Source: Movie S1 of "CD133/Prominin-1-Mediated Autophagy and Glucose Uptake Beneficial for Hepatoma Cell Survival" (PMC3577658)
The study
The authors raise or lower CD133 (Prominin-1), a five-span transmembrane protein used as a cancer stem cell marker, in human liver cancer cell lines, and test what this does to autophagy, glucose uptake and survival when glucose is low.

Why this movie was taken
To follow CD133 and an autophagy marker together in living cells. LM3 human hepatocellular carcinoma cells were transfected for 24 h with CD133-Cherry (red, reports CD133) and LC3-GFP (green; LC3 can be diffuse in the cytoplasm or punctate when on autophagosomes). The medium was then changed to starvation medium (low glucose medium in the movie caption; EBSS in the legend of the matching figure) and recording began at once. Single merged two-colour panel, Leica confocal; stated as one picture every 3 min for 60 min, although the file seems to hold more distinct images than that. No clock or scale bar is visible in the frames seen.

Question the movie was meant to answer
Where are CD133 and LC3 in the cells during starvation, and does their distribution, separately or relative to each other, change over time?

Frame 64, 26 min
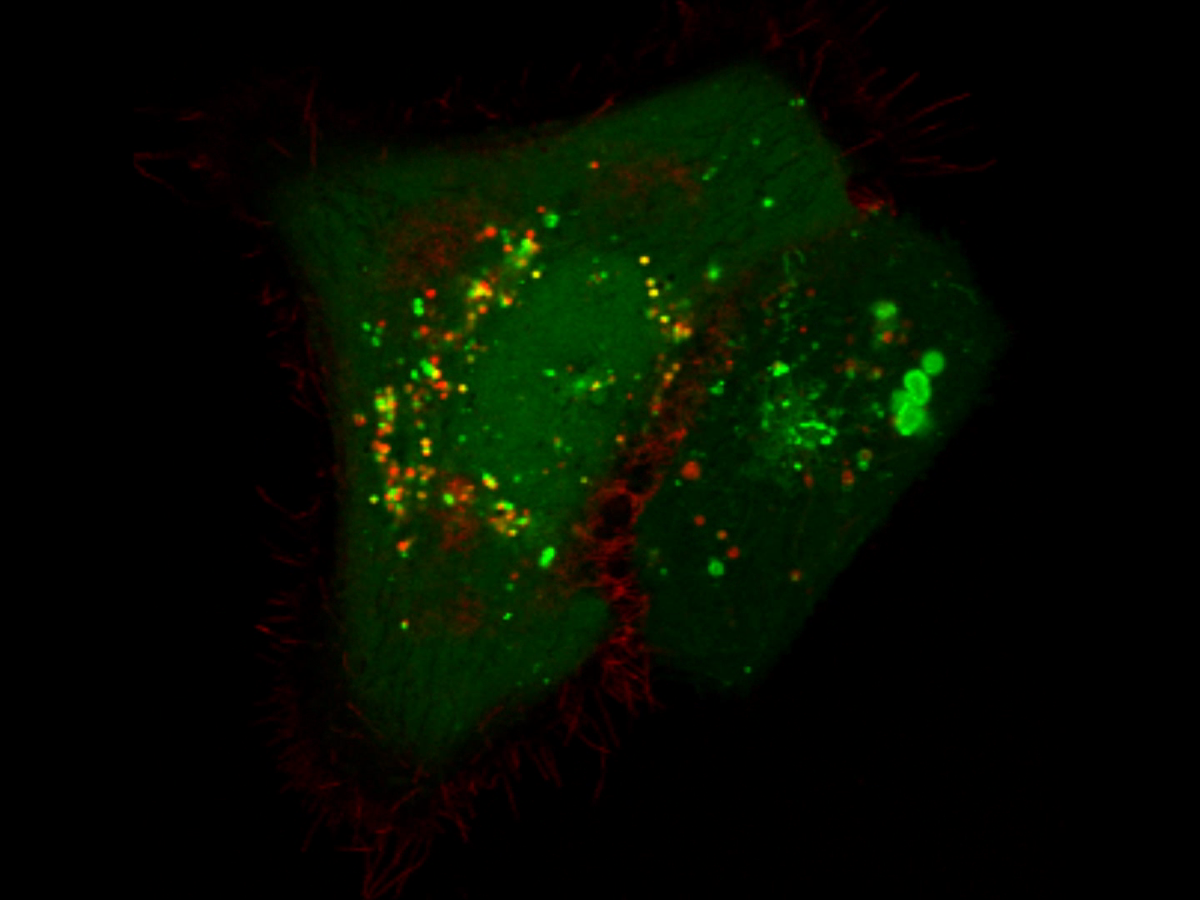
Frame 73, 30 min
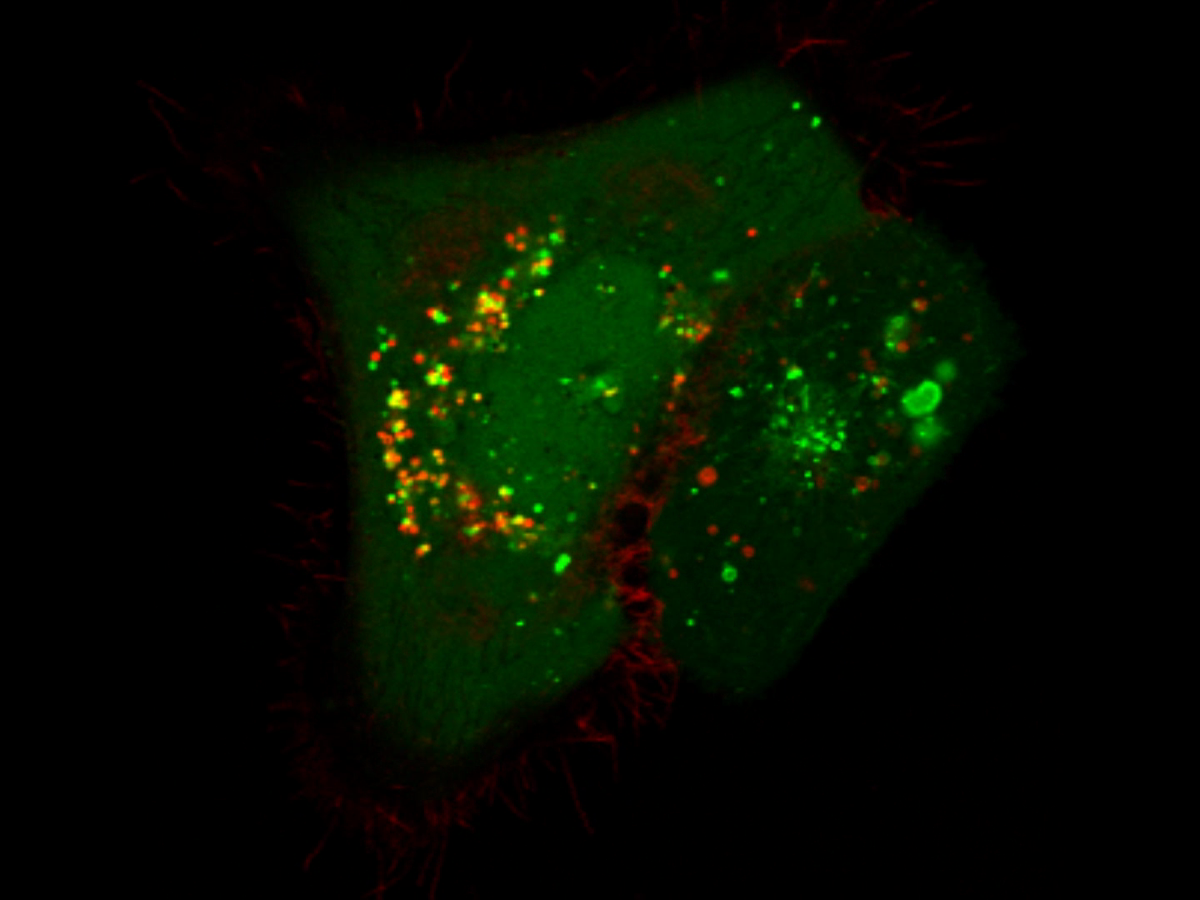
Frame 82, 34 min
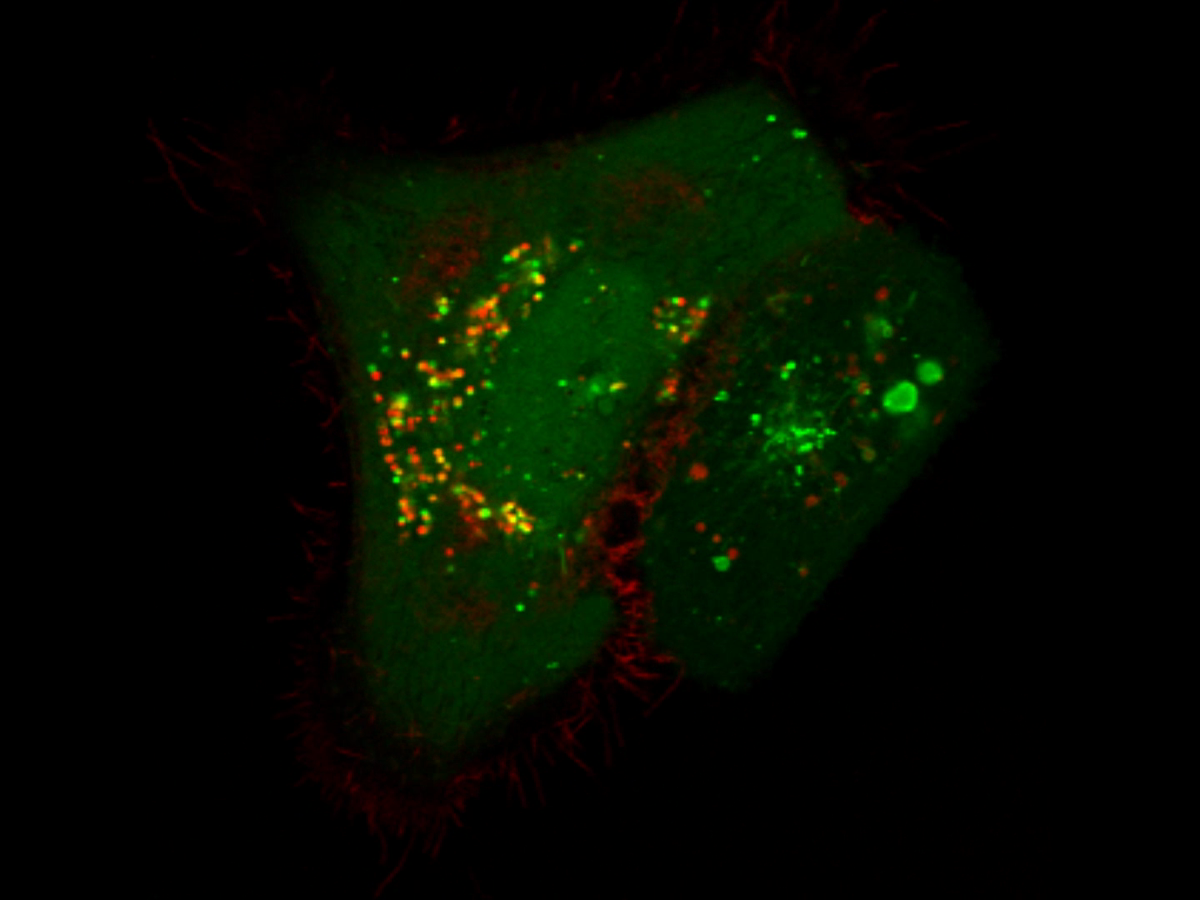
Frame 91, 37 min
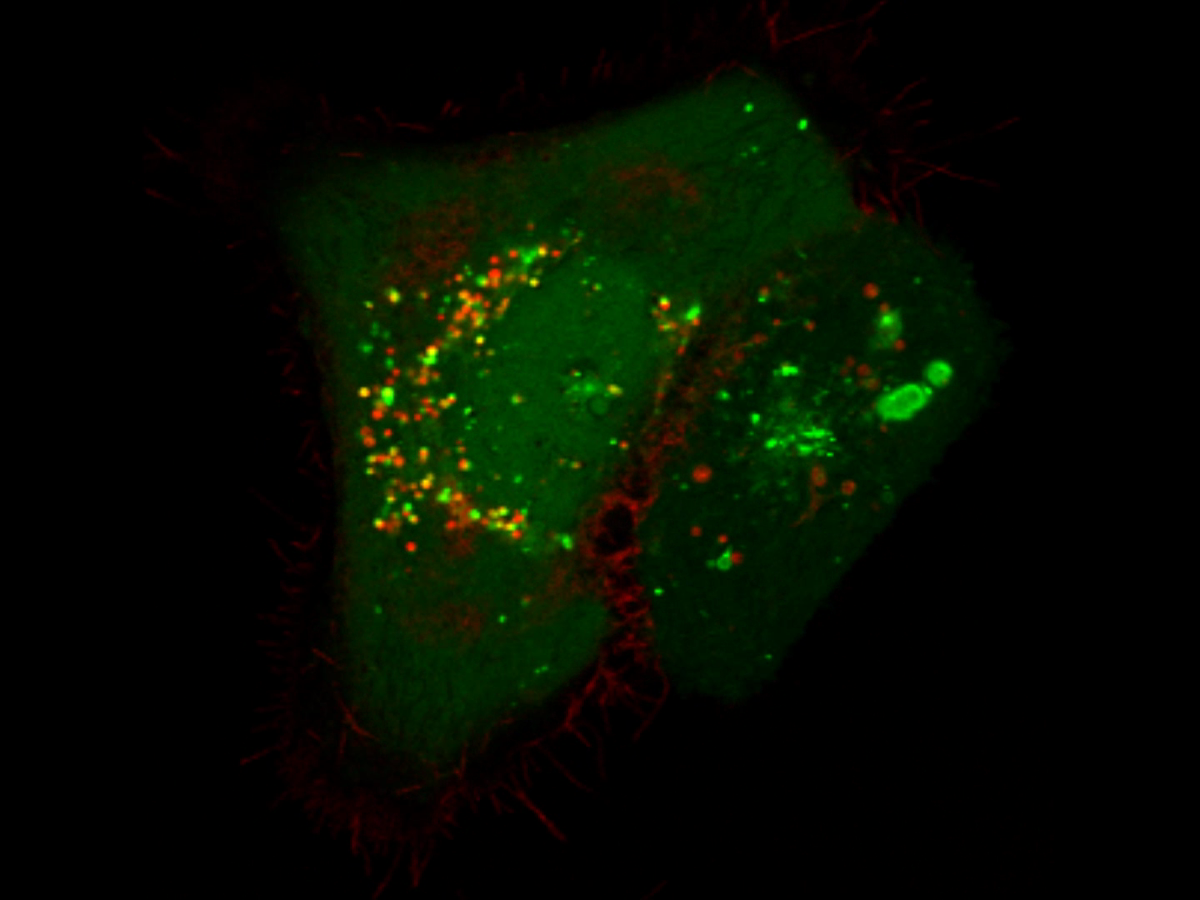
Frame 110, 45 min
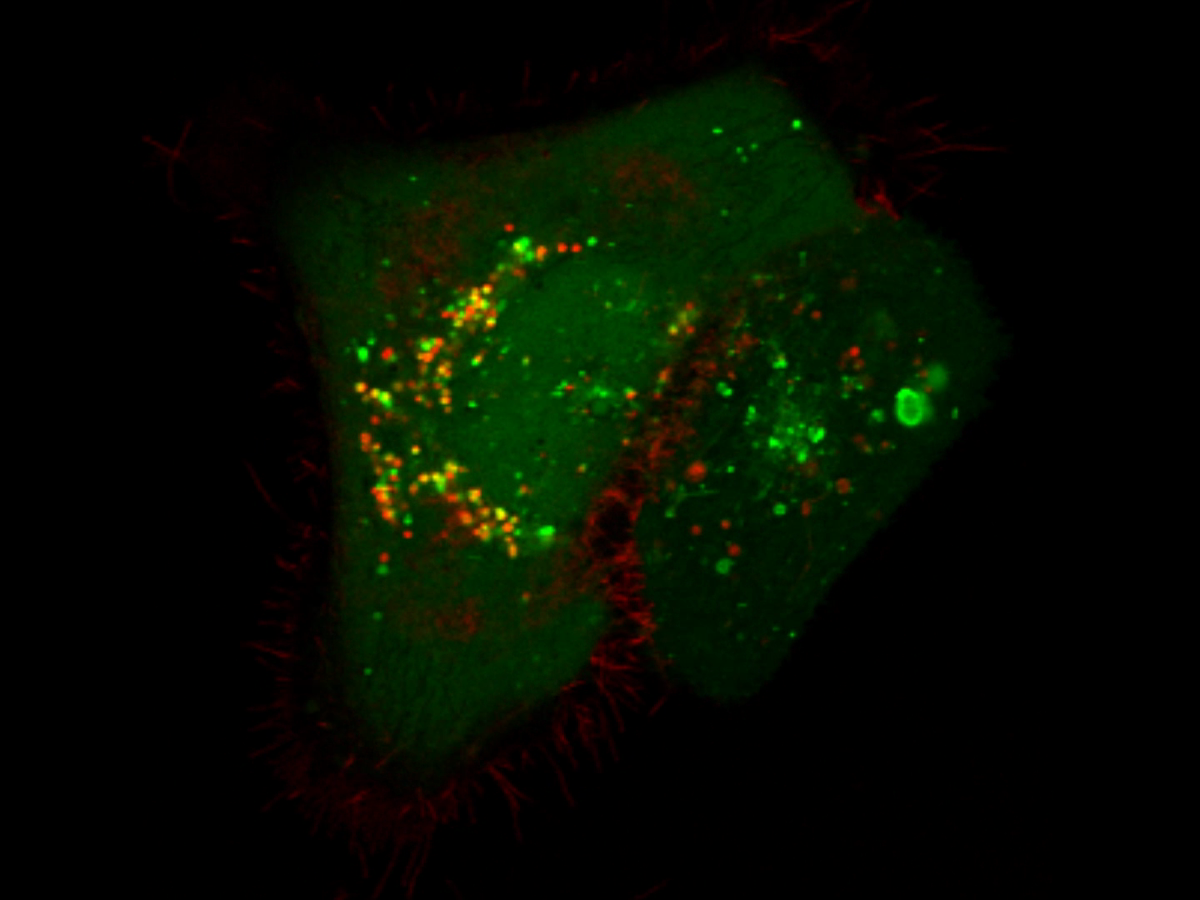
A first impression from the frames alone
CD133 leaves the same region in its own tubules, mostly without LC3. Seen: branched or long, thin CD133 threads run outward near the LC3 centre in several images (about 22, 37-48 and 60 min), at 41 min beside an LC3 thread without merging. The CD133 thread remains drawn out from its vesicle at 45 min. Inference: two membrane carriers share tracks but sort their cargo separately, which would suit endosomal recycling of CD133 and argues against CD133 simply being delivered into the LC3 compartment. This cell has no visible CD133 at its free edge, so the tubules' destination is unexplained.

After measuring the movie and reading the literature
CD133 threads lie beside, rarely on, LC3 threads
In one of two starving liver cancer cells, the surface protein CD133 sits in thin internal threads that carry only a weak trace of the autophagy marker LC3, while nearby LC3 threads carry almost no CD133; the movie cannot show where the threads come from or go.

The tests that matter most cannot be run here: whether the threads move outward, what compartment they are, and whether they return CD133 to the surface. Images are about 3 minutes apart and there is no marker. One measurement also came out against the finding: the CD133 threads carry a weak LC3 excess.

Two LM3 cells share the field. The left is bright in CD133 at its edge; the right has almost none there (about 1 grey level against 8) and holds CD133 vesicles around a centre of LC3 vesicles and tubules. In this right cell, thin CD133 threads are visible in 11 of 17 distinct images. At frames 99, 108 and 117 a thread joins round CD133 vesicles; at 63 it branches.

Eleven threads chosen by eye were traced. Their green excess is small (median 3 grey levels), and 10 of 11 stay below the 95th percentile of shifted masks. Yet 9 of 11 are above the shifted median, a weak pooled excess (p about 0.01-0.02, threads not independent). Matched for red brightness, faint objects in the left cell show no more LC3 than the threads do. So 'mostly without LC3' is fair as description, but does not prove sorting. The reverse is clearer: 3 of 3 LC3 threads carry no CD133 above control.

Several parts of the interpretation fail or stay open. Short CD133 rods exist in the first two images, before the LC3 tubules, so the threads need not come from the LC3 centre. The LC3 thread at frame 108 runs to one side, so shared tracks are not shown. None of 11 threads was seen delivering CD133 to the edge.

The best account is endosomal tubulation, known within minutes of starvation (SNX1), in line with CD133 in Rab11-associated recycling endosomes, the nearest known work. CD133 vesicles strung on microtubules, reported in liver cancer cells, could look the same. Lysosome tubules are less likely this early. Surface protrusions are unlikely by distance and by their joins to vesicles, but not excluded.

The source paper describes only increasing yellow vesicles; its Fig. 2C partly crops this neighbour. The claim kept is narrow: in 1 of 2 cells of one movie, CD133 threads and LC3 threads are largely different structures. It does not contradict the overlap of CD133 and LC3 in the left cell. Fast two-colour imaging with Rab11, SNX1 and LAMP1, plus a surface pulse-chase, would decide.

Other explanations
1) Lysosome or autolysosome tubules (about 15%). For: CD133 meets Lysotracker compartments in this paper. Against: the ALR paper opened shows such tubules at 8 h starvation, much later than here. No lysosome marker in S1.
2) CD133 vesicles strung on microtubules rather than continuous tubules (about 18%). For: in HCC PLC cells CD133 filaments resolve by STORM as vesicles on tubulin filaments, RAB5 and RAB7 negative; some threads are beaded. Against: f99 and f108 look continuous, but resolution cannot decide.
3) Surface folds or left-cell protrusions over the neighbour (about 8%). For: the junction bristles with CD133 protrusions; CD133 overexpression makes long surface fibres; S2 threads may be marginal. Against: in 4 of 5 images measured the thread is about 90-155 px from the nearest sustained junction red on its row, and in the fifth none was found; threads join round vesicles. No surface label, so not excluded.
4) Codec, bleed-through or display artefact as the source of the threads (<2%): they recur in independent images and LC3 rings do not leak into red. The small green excess on threads could however be chroma compression or out-of-focus LC3 haze.
5) One tubule split into two colours by motion between channels (<3%): red and green shapes differ.

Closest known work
Nearest, PMC6381095 (opened): CD133 internalised, carried by dynein to pericentrosomal endosomes overlapping Rab11, then back to the plasma membrane; pericentrosomal CD133 reported in SK-N-DZ and Huh-7. Same: endosomal CD133 that is not simply autophagosome cargo. Differs: passages read show fixed cells, no live tubules and no CD133-LC3 thread comparison. What is left as new is only that live picture, in one cell.
PMC10581692 (opened): CD133 filaments in HCC PLC cells are vesicles on tubulin filaments and CD133 passes between cells. Same: thread-like CD133 in liver cancer cells. Differs: bridges between cells; no LC3 comparison in the passages read.
PMC9806675 (opened): SNX1 endosomal tubules rise within minutes of starvation. Same: timing and shape. Differs: not CD133.
PMC6697732 (opened): autolysosome tubules at 8 h.
PMC5342810 (opened): CD133-linked autophagy in glioma; no tubules in passages read.
PMC6828804 (opened): CD133-driven surface fibres.
PMC5896254, PMC10001168 (abstract openings only): RAB11A membranes in autophagosome assembly; review of endosomal CD133.

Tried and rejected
Automatic thread counts picked up rods, vesicle edges and junction fibres, and their junction distance failed from f72 on; not used. The first shift control gave no output and was redone. Left-cell bright puncta as a positive control for 'LC3 would have been seen' was rejected after the brightness-matched test: faint left objects show no LC3 either, though many of these may be surface or haze texture. A check's right-cell punctum sample (2-4 per image) was too small; the larger one (n=70 bright, detections pooled over images, not independent objects) gives a green/red ratio of 0.10 against 0.24 in the left cell. Red over time was tested for clearance of CD133: roughly flat after f18, uninformative. S2 threads as a replicate: set aside as possible margin folds.

